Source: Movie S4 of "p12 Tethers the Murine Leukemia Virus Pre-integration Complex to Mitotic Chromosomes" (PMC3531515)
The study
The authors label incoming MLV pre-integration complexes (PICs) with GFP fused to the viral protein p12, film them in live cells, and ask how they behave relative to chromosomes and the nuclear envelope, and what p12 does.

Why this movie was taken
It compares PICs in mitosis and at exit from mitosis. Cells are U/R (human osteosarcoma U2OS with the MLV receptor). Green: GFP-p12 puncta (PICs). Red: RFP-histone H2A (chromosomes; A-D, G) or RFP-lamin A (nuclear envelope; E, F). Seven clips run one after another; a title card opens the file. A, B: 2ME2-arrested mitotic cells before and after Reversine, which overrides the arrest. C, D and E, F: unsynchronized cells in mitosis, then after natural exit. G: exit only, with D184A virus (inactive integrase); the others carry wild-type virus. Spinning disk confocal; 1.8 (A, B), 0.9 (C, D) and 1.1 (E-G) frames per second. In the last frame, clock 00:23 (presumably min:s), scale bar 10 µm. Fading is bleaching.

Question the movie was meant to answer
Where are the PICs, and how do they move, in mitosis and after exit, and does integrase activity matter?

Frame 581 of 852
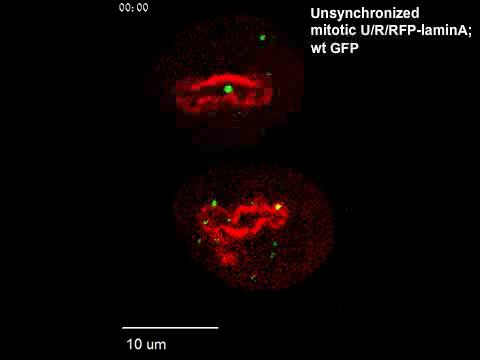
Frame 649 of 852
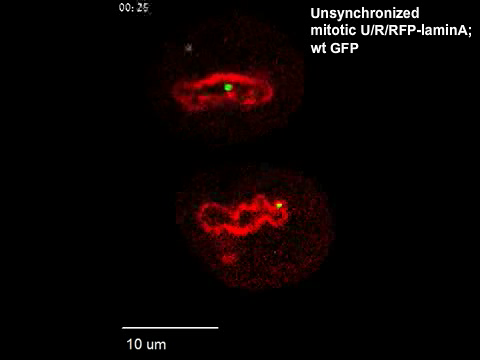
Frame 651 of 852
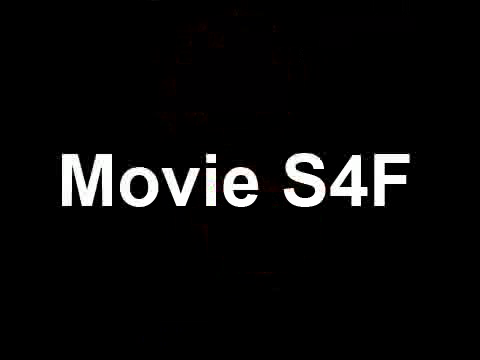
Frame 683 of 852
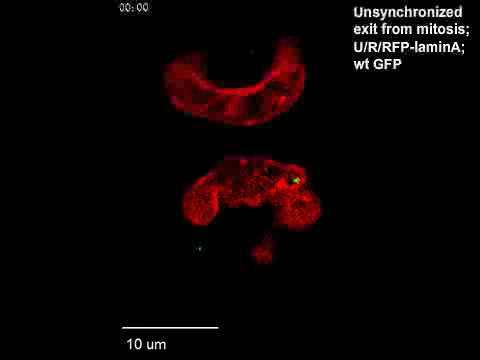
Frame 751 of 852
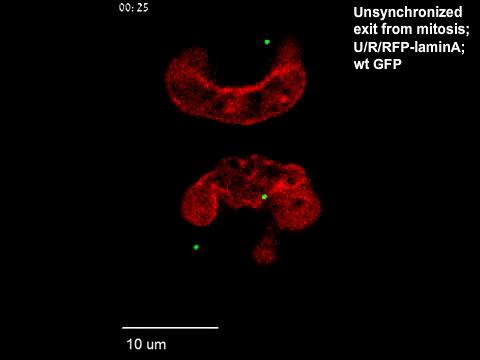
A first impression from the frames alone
Clips E and F may show the same sister pair, before and after envelope maturation. Seen: the scale is the same, and in both clips a smoother nucleus lies above an irregular, knobbly one at nearly the same field positions. In both, a small lamin-positive body sits on the far side of the lower nucleus, and a GFP-p12 spot lies near the same end of that nucleus. The pair is somewhat closer in F, as expected if nuclei round and spread after telophase. My notes treated these as different cells. Inference: if they are one pair, this is a before-and-after record, and the still complex at the end of the lower nucleus in E could be the one that travels about 1.5 µm in F. Against it, the bright complex enclosed in the upper nucleus in E has no clear counterpart in F, though it could be out of focus.

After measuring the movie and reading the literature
Two clips show one cell pair, as published
The two lamin clips do show the same pair of daughter nuclei about an hour apart, which the paper's figure legend already states; whether one particular virus spot is the same in both cannot be told.

Two tests decide this finding. Exact matching of lamin landmarks came out against it in the single plane available, and following one virus spot through the hour between the clips cannot be run. The pairing therefore rests on the authors' own statement.

That statement is explicit. The Fig. 4 legend says the same cells were imaged at mitosis and at exit, and that panel G, which is clip F, was imaged about one hour after the first session. The Movie S4 legend calls E and F 'before and after exit'. The suspicion was right, for one lamin pair of one, and is already published.

The pixels are compatible. Scale bars match, and a smoother nucleus lies above a knobbly one in both clips. From E to F the centres approach from about 14 to 11 µm. Section area rises from 33 to 66 µm² in the upper nucleus and from 34 to 61 µm² in the lower at a matched threshold; at the strictest threshold the outlines break and the lower nucleus shows no growth. Diffuse lamin A disappears. This suits telophase followed by early G1. Against it, outlines do not overlay, and the small lamin body moves about 4 µm to the other side of the nuclear midline. Growth and rotation could explain this, but that is inference.

The further idea, that the still complex in E is the moving one in F, is undecided. Seen: the right-end spot stays within 0.28 µm in 35 of 35 frames in E, while a right-end spot in F spans 1.68 µm over 23 of 35 frames, with nuclear drift of at most 0.03 µm. Drift is excluded, and only one spot occupies that place in F in 24 of 24 frames. Untested: identity and cause. The lower E cell begins with seven detected spots and ends with one, so the still spot is the one that stayed detectable. F has three intranuclear tracks. Not everything in E is still: a cytoplasmic spot of the upper cell spans 1.10 µm. I put identity near 0.2.

The same design is stated for the D184A cells. Clip G of Movie S2 correlates 0.68 with clip G here, against 0.29-0.56 in controls, a modest margin.

Nearest in print is the source paper itself, whose Fig. 5C quantifies loss of retention after drug-induced exit; a later paper models p12 release on exit. Nothing new is left beyond the per-spot spans. One slip emerged: the Movie S4 legend sends readers to Movie S2 part F for the D184A cells, whereas the text and screen labels say part G.

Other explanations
1. Different sister pairs oriented alike: about 0.02. Contradicted by the Fig. 4 legend; the landmark mismatch would fit it.
2. Same pair, different complexes at the right end: about 0.8 for that sub-claim. The lower E cell starts with 7 detected spots, F has three intranuclear tracks of 23, 25 and 13 of 35 frames, and nothing was filmed in between.
3. The motion in F is drift: rejected; nuclear drift at most 0.03 µm, extranuclear spot 0.45 µm, right-end spot 1.68 µm.
4. The F track hops between two spots: not favoured, since exactly one spot is in the box in 24/24 frames, but a small jump between frames 701 and 703 leaves a swap possible.
5. The upper bright complex is missing in F through focus, bleaching, motion or loss: cannot be separated in a single plane.

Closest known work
Nearest: PMC3531515 (source, opened): same pair, same before/after statement, same release on exit; nothing is left as new except the per-spot spans, and identity of a spot is untested. PMC6021111 (opened, passages): models p12 release from chromatin after mitotic exit; no before/after record of one nucleus pair in those passages. PMC4650138 (opened, passages): GFP-p12 cores in mitotic and interphase cells; no one-pair follow-up in those passages. PMC2978732 (not opened, abstract only): tagged p12 localisation at early infection.

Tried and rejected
Exact overlay of lamin outlines: fails. Small lamin body as fixed landmark: fails, about 4 µm and across the midline. First area estimate used unequal thresholds; replaced by matched fractional thresholds, of which the 0.5 level shows no growth of the lower nucleus. Drift as cause of motion: rejected. Identity of a spot across the hour: cannot be run. Searches found no closer record. Movies S1, S3, S5 and S6 were not opened; their legends describe other experiments, with S6 C another exit clip.

